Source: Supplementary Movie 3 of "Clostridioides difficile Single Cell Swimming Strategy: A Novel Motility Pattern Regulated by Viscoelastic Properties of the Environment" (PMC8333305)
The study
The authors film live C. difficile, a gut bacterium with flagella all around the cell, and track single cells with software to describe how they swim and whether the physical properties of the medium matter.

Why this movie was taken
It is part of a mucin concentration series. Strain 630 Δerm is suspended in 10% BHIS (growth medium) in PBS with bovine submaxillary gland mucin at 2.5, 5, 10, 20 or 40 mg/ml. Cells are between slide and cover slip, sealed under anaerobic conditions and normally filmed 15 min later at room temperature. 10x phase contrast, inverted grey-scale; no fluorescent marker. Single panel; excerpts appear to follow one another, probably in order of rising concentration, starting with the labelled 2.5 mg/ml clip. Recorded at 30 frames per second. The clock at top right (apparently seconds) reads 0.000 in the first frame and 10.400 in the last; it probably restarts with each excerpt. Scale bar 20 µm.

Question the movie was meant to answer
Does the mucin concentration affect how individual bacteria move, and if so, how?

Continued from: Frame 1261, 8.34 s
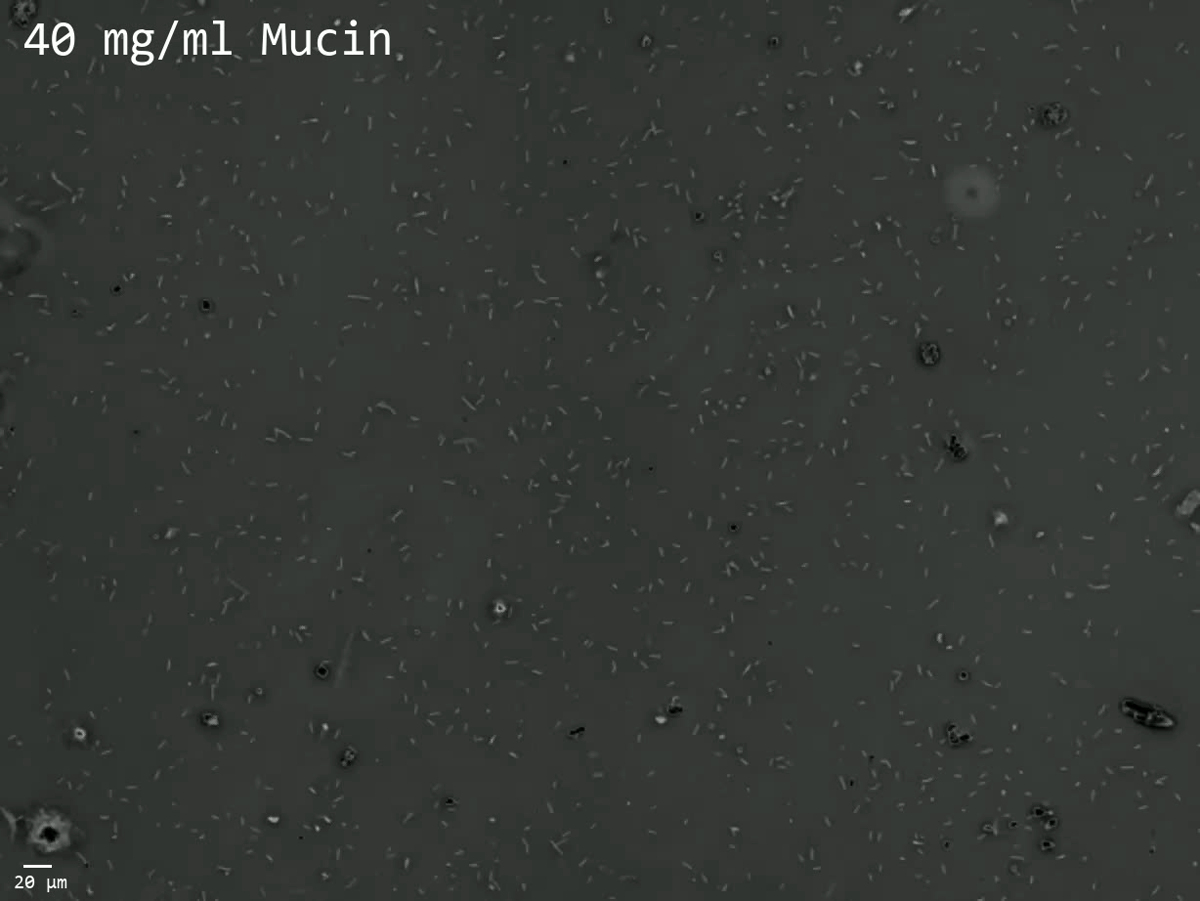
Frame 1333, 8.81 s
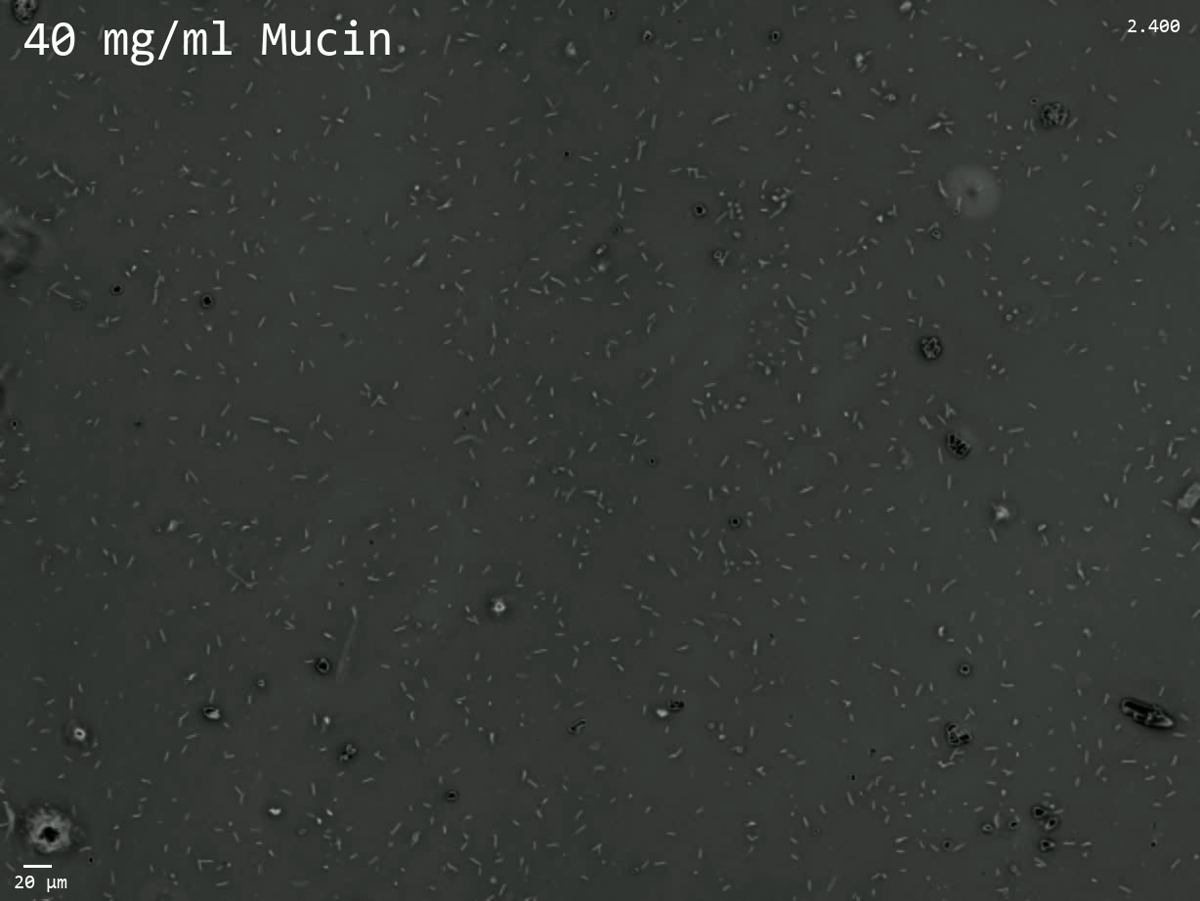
At 40 mg/ml mucin, *C. difficile* swims in long, nearly straight runs. Over 2.4 s on the clock about 95% of the tracked rods do not reverse at all, and a typical one turns only about 8° in a second. Rods advance along their own axis at about 5-6 µm/s, the faster ones at 7-8, so nearly half of those followed throughout move more than 10 µm. Speed is slightly below that at 20 mg/ml, but headings last longer.

Several small mucin or debris bodies drift together by about 3 µm while larger ones stay fixed, so slow flow adds a little over 1 µm/s in one direction. It cannot explain rods that travel in all directions, and diffusion in thickened medium should add little.

Drag has therefore not stalled the flagella. A more viscous medium should slow rotational wandering and can steady a flagellar bundle, and both would straighten paths; elastic chains may also help the filaments push. Not every cell is mobile: some rods, and dot-like cells that may stand upright, nearly hold position. A few rods lie beside an irregular body at the end, which may be only a chance encounter.

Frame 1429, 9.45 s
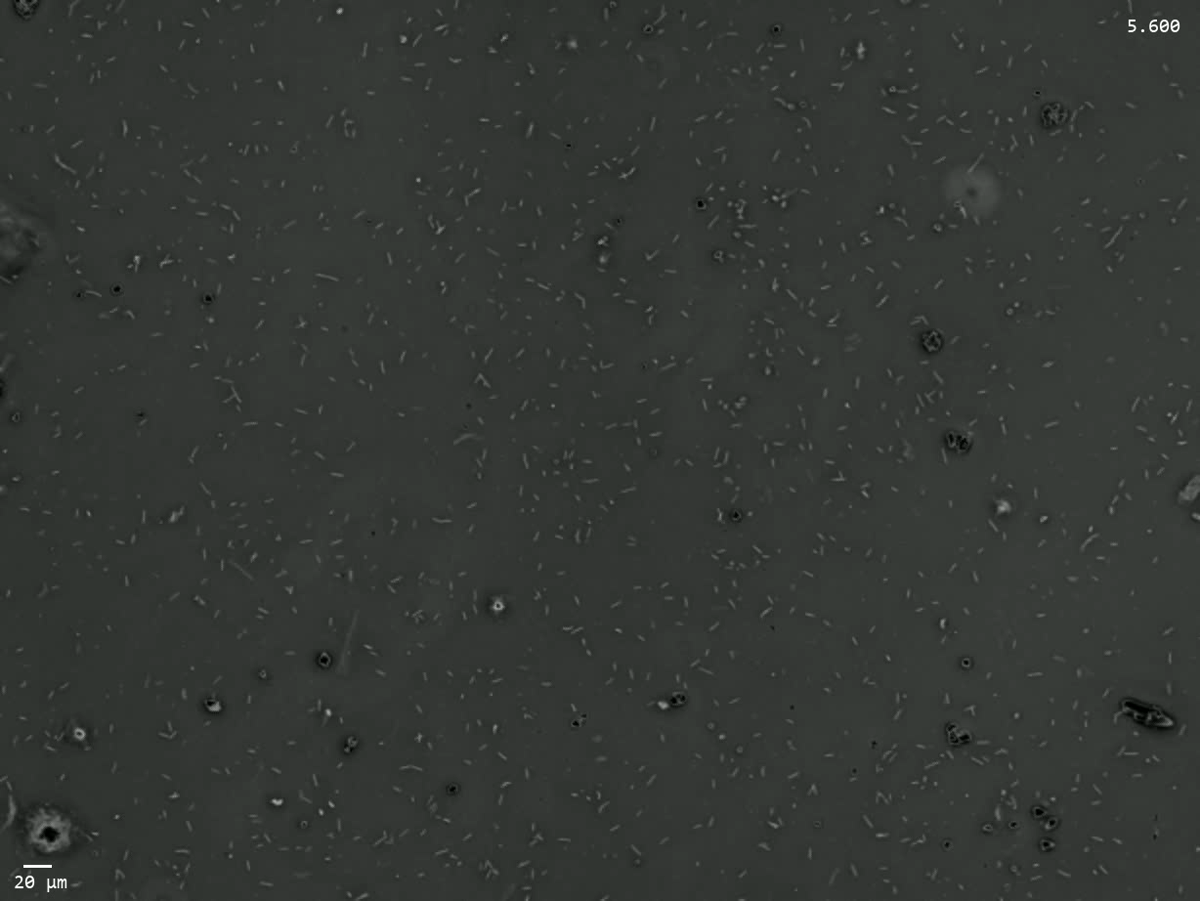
*C. difficile* continues its long runs at 40 mg/ml mucin, with no slowing over another 3.2 s on the clock. Rods still advance at about 5-6 µm/s in all directions, about 95% of them without a reversal, and half of those followed throughout move more than 10 µm. Several small bodies creep about 3-4 µm together while large ones stay fixed, so drift of a little over 1 µm/s adds to these runs but does not cause them.

A compact body also seems to turn as it shifts. The medium around it is therefore probably a fluid of overlapping chains and not a stiff gel, which would let flagella advance cells while perhaps still giving them purchase.

A minority remains in place. A curved cell about 16 µm long stays put against the drift and a thin, straight rod does not move at all, so both are probably attached to the glass. Dot-like bodies in the upper cluster also persist; they could be upright cells, spores or debris. Mobility is therefore widespread but not universal.

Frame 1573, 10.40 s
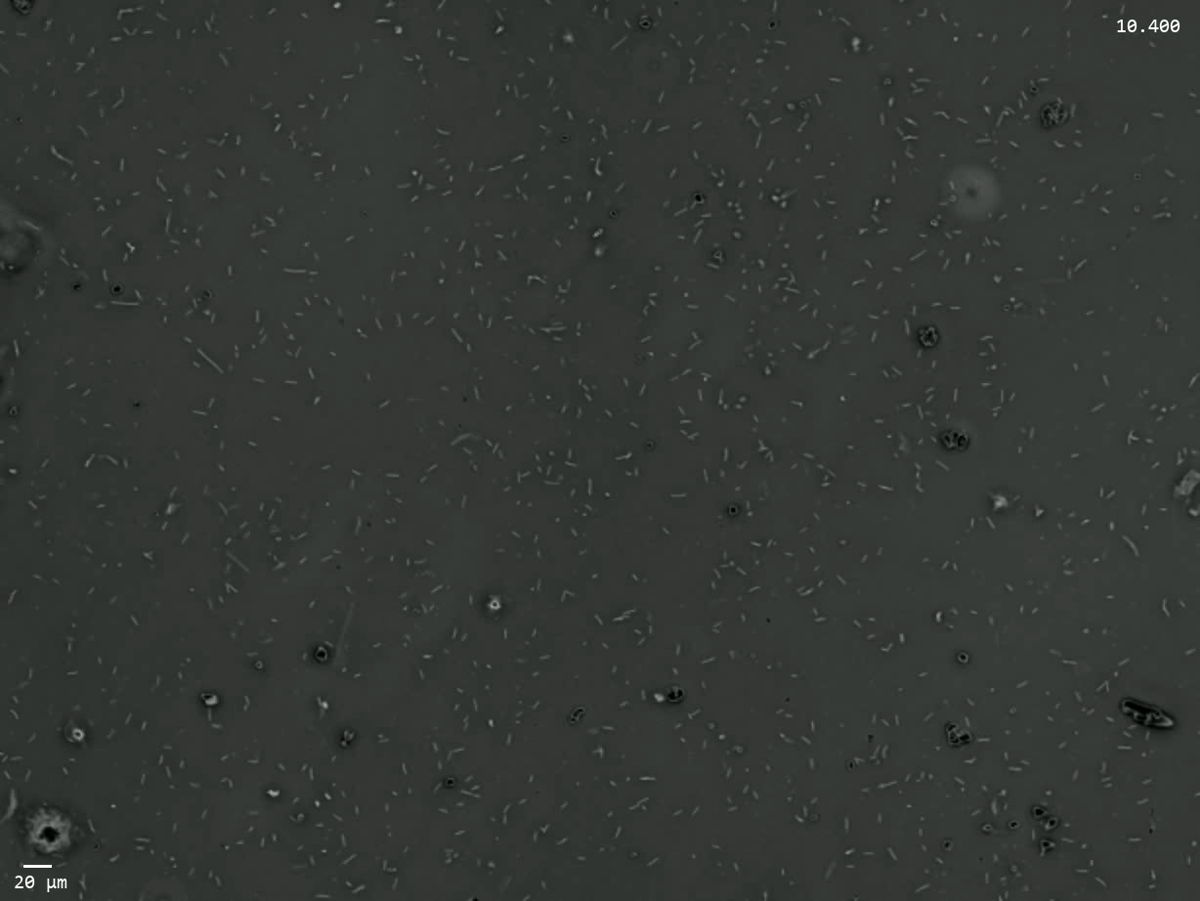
At 40 mg/ml, the highest dose, *C. difficile* keeps making long runs to the end of the film. Over the last 4.3 s tracked, rods swim at about 5-6 µm/s in all directions, nine in ten without reversing, and more than half of those followed throughout move over 10 µm. Most long rods of 9-12 µm, probably undivided or end-to-end cells, travel tens of micrometres too, so mobility is not limited to short cells. Drift has eased to about 1 µm/s, judging by the small bodies. One small irregular body changes outline, probably turning, which fits a fluid medium. The long curved cell keeps one end in place while its body tilts slightly, as a cell tethered to glass would.

Across the series, more mucin changed mainly how long a cell keeps going one way: fast rocking in place at 2.5 and 5 mg/ml, 4 µm out-and-back runs at 10, curving runs with occasional reversals at 20, and nearly straight runs at 40. Speed within a stroke or run changed little, staying around 5-9 µm/s from 5 mg/ml upward. Later work on this species likewise reports that long runs appear only when mucin or another long polymer makes the medium more elastic (PMC10098170). Separate preparations, with one field per dose, remain a limit.

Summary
*C. difficile* presumably swims by rotating flagella spread over its body, a mechanism known from other peritrichous bacteria; the filaments are not resolved here. Five separate preparations follow one another, and single cells can be followed within each.

At 2.5 mg/ml (0-2.0 s), rods stay put, turning and jostling little more than diffusion allows, with brief rocking along the body in many. At 5 mg/ml (2.1-4.1 s), most shuttle about 2.5 µm forward and back, reversing roughly every 0.4 s. At 10 mg/ml (about 4.2-6.1 s), runs lengthen to about 4 µm and 0.8 s, but each is largely undone by the next, so crowded and sparse patches survive. At 20 mg/ml (6.25-8.2 s), cells make curving runs at about 7 µm/s and reverse only about once in 8 s. At 40 mg/ml (8.34-10.4 s), runs are nearly straight at 5-6 µm/s and reversals are rare. Headings are random, and slow drift explains little of the travel. No dose clumped, aligned or jammed the population. The abrupt density changes are dissolves between preparations.

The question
Yes, mucin concentration affects how individual cells move. It mainly sets how long a cell holds one direction before reversing, and hence how far it gets: over about 3 s, net travel is typically 2-4 µm at 2.5-10 mg/ml (0-6.17 s) but about 11 µm at 20 and 15 µm at 40 mg/ml (6.25-10.40 s). Speed within a run changes much less, at about 5-9 µm/s from 5 mg/ml upward. Cells at low dose are therefore not simply idle or stuck; many produce thrust that cancels. A companion film in the synthetic polymer PVP shows rocking at 0.8% and long runs at 3.2%, which points to the physical properties of the medium and away from a chemical effect of mucin. This movie cannot separate viscosity from elasticity. With one field per dose, differences between preparations remain possible, and no mucin-free clip is included; in a companion film without polymer the same strain only jostles in place.

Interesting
1. *Reversal interval grows with dose.* Runs last about 0.4 s at 5 mg/ml, 0.8 s at 10 and several seconds at 20-40, while speed hardly changes. Flagellar load may steady the bundle or delay motor switching; in *E. coli*, viscosity suppresses tumbling and elasticity raises speed (PMC4938119). Confidence: high for the pattern, low for the cause. Test: finer doses, viscosity-matched media without elasticity, and labelled flagella.

2. *Uneven mobility.* Even at 20-40 mg/ml about a fifth of rods shift less than 3 µm in 3 s, and one long curved cell at 40 pivots about a fixed end. These cells may be stuck or have idle motors; phase-variable flagellar expression, known in this species (PMC5386303), could contribute. The difference is clear, its cause unknown. Test: a flagellar-promoter reporter and coated glass.

3. *No accumulation at the bodies.* At 20-40 mg/ml, rods are as dense within 20 µm of the mucin or debris bodies as far from them, and small bodies drift and seem to turn. The medium is probably fluid, with little strong binding to this material. Confidence: moderate. Test: bead microrheology and labelled mucin.

